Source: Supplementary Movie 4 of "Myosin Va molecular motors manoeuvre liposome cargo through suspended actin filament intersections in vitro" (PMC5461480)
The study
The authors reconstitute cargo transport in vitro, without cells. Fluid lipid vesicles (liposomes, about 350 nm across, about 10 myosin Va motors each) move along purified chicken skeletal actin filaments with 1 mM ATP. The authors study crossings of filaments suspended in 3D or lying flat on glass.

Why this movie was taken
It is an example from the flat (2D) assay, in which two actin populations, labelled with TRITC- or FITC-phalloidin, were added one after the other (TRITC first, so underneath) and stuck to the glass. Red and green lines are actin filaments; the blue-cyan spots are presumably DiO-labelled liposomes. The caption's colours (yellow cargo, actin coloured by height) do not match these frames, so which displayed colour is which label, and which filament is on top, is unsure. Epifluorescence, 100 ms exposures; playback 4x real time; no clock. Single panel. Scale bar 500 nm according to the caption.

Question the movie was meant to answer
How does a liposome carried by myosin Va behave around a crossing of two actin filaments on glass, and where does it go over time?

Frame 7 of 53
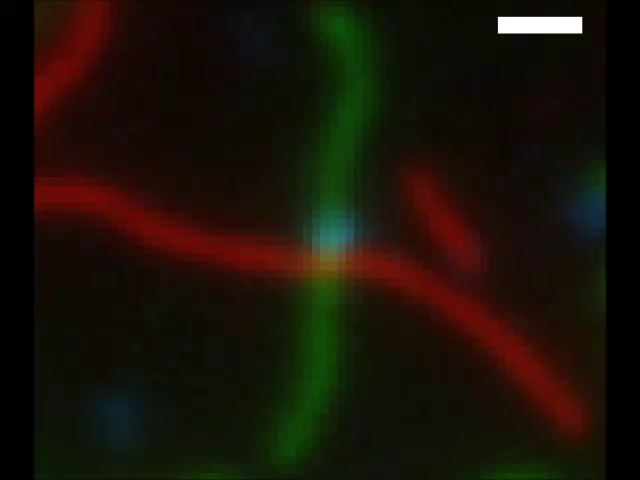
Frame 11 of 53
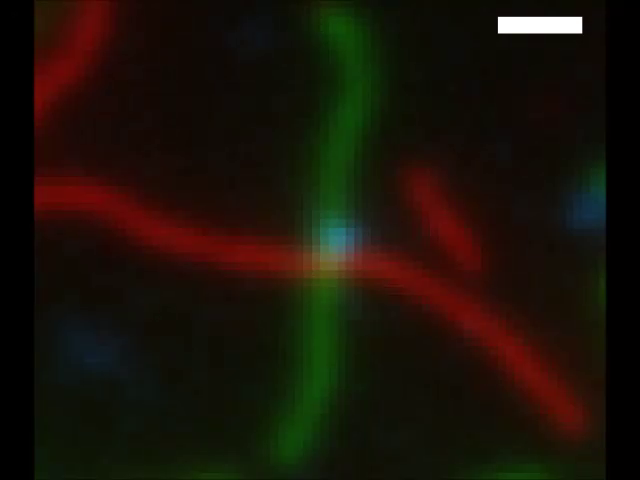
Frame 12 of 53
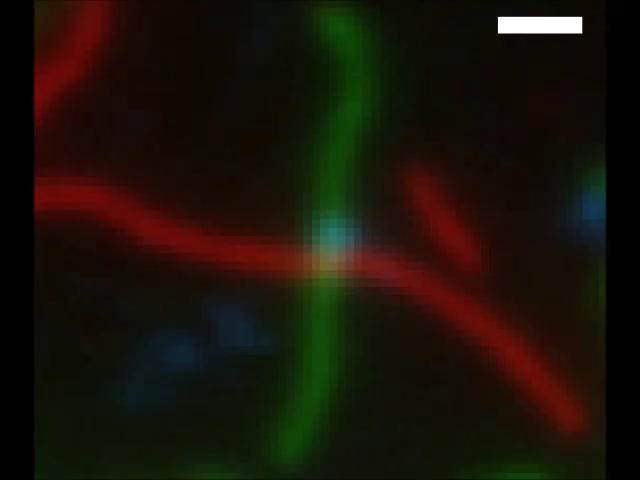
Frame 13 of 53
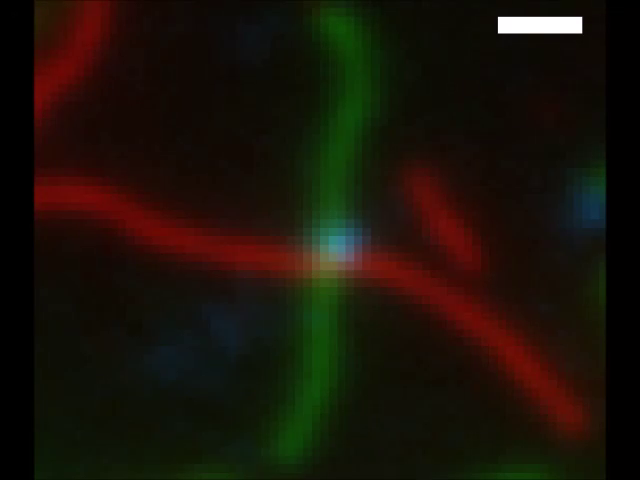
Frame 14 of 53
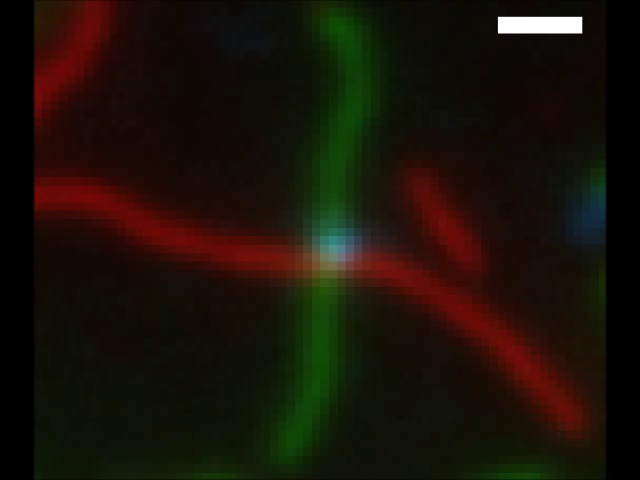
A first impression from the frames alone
The hold is on the wrong side of the crossing for a simple pull from the second filament. Frames: the liposome is held for about 2 s with its centre short of the second filament, then passes the intersection in one frame. Inference: motors bound to the second filament at or ahead of the vesicle should pull its centre toward the intersection, and that arm also slopes forward. Original-track motors pull forward too. Both teams would then favour entry, with backward drag mainly after the crossing. A long hold on the near side therefore needs something else: original-track motor heads blocked where the other filament covers their binding sites, trailing motors acting as brakes, or a second-filament anchor lying behind the centre. This weakens the plain tug-of-war reading in the notes. A constant offset between liposome and actin channels of about 90 nm along the track would put the hold directly over the crossing and remove the puzzle.

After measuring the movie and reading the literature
Vesicle stalls just before a crossing, shifted sideways
In one of two vesicles filmed at the same crossing of actin filaments, the myosin-driven vesicle stalls for about two seconds just short of the crossing, shifted to one side, and then jumps past, which an obstacle plus a second handhold could explain but which was not tested.

The limits come first. This is one liposome. The only comparable movie shows another liposome at the same crossing, and it does not stall on the near side. Registration along the track in Movie 4 cannot be tested from the movie, no motor is visible, and which filament lies on top is stated inconsistently in the source.

What is seen: the liposome approaches at about 25 nm per frame, stops 160-172 nm short at frames 7-9, creeps to -56 nm by frame 29 (median -79 nm over frames 13-29) and is 74 nm beyond the red filament one frame later. The first reader's near-side hold is there, as a slow creep rather than a fixed rest. The liposome also shifts about 55 nm right of its track as it stops, and the shift fades after passing. Against making much of this, it strays 34-62 nm to the other side in frames 50-53, far from the crossing. Bleed-through and drift within the movie do not explain the hold.

Movie 3 makes a 90 nm offset less likely: its liposome sits within about 15 nm of the red arm on the same actin view. An error specific to Movie 4 remains possible, because actin was imaged before liposomes were added.

The first reader argued that both teams should pull the vesicle in, so the hold weakens a tug-of-war. That step does not follow. A head halted before the crossing becomes a backward tether once the vesicle passes over it, and a head on the red arm pulls right and forward; the centre can rest between. A toy model shows that this is possible (-55 to -81 nm with two or three halted heads), and rigid contact with a low obstacle gives 49-69 nm. It does not show that it happened: one halted head gives only -10 nm, most configurations without a barrier fall outside the observed range, and the barrier fit is partly circular.

The paper already calls the overlying filament a steric hindrance and, for its 3D model, says that cargo hesitates and recentres. Supp Fig 5C prints the near-side frame unmeasured. Simulations and cell work describe cargo stopped at crossings and slipping aside.

The 500 nm bars of movie and figure differ about 1.9-fold, and the figure's scale gives the more typical speed. True distances may nearly double, which would strain the contact explanation.

Verdict: a near-side stall in 1 of 2 liposomes, cause untested, compatible with the paper's own mechanism and not evidence against tug-of-war.

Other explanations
1. Registration offset along green (about 0.25). FOR: actin was imaged before liposomes were flowed in and is a still picture; no fiducials are described for 2D; Movie 4 cannot test it (residual 21-22 nm for any shift from -100 to +100 nm). The -34 to -62 nm drift off green in frames 50-53 could be a sign of misfit. AGAINST: in Movie 3, same actin view, the liposome on the red arm lies within -7 +/- 14 nm of it (+12 nm just after leaving), so an 80-90 nm error would have to be specific to Movie 4. A constant offset cannot make the shift during the stall.
2. Cargo-body contact alone, no red motor (about 0.15). FOR: contact at 49-69 nm fits the end of the hold; sideways rolling could give the offset. AGAINST: the arrest begins at 160-172 nm.
3. Pull by red motors with freely moving green motors (about 0.08). FOR: rightward shift. AGAINST: toy median 0 nm, 16% in range.
4. Trailing-motor drag or a sticky spot unrelated to the crossing (about 0.07). AGAINST: the stall is at the crossing, and Movie 3 also stalls there.

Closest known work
Nearest: PMC5461480 (source, opened): same event, obstacle plus tug-of-war mechanism, hesitation. Left as new: only the measured side, distance and sideways offset of one stall.
PMC3573032 (passages opened): simulated myosin-V cargo at crossed filaments, two-team tug-of-war, cargo stuck at or before the intersection, or dipping to the side; no measured hold offset.
PMC5482975 (passages opened): endolysosomes on microtubules pause at tight crossings and some go off-axis before passing; it warns that 2D lateral offsets against a separately taken filament image are unreliable, which applies here.
The last two searches, on microtubule crossings, were refused for lack of calls; that literature is only partly covered.

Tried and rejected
Actin bleed into the cargo fit: rejected, same position in two channels after background subtraction. Within-movie stage drift: not seen in the edge liposome. Repeated frames: consecutive frames all differ. Fixing Movie 4's along-track offset from green's curvature: uninformative. Constant sideways offset as the cause of the shift: rejected, since approach and exit medians are near zero. Repeat of the near-side stall in Movie 3: came out against. Two last literature searches were refused.

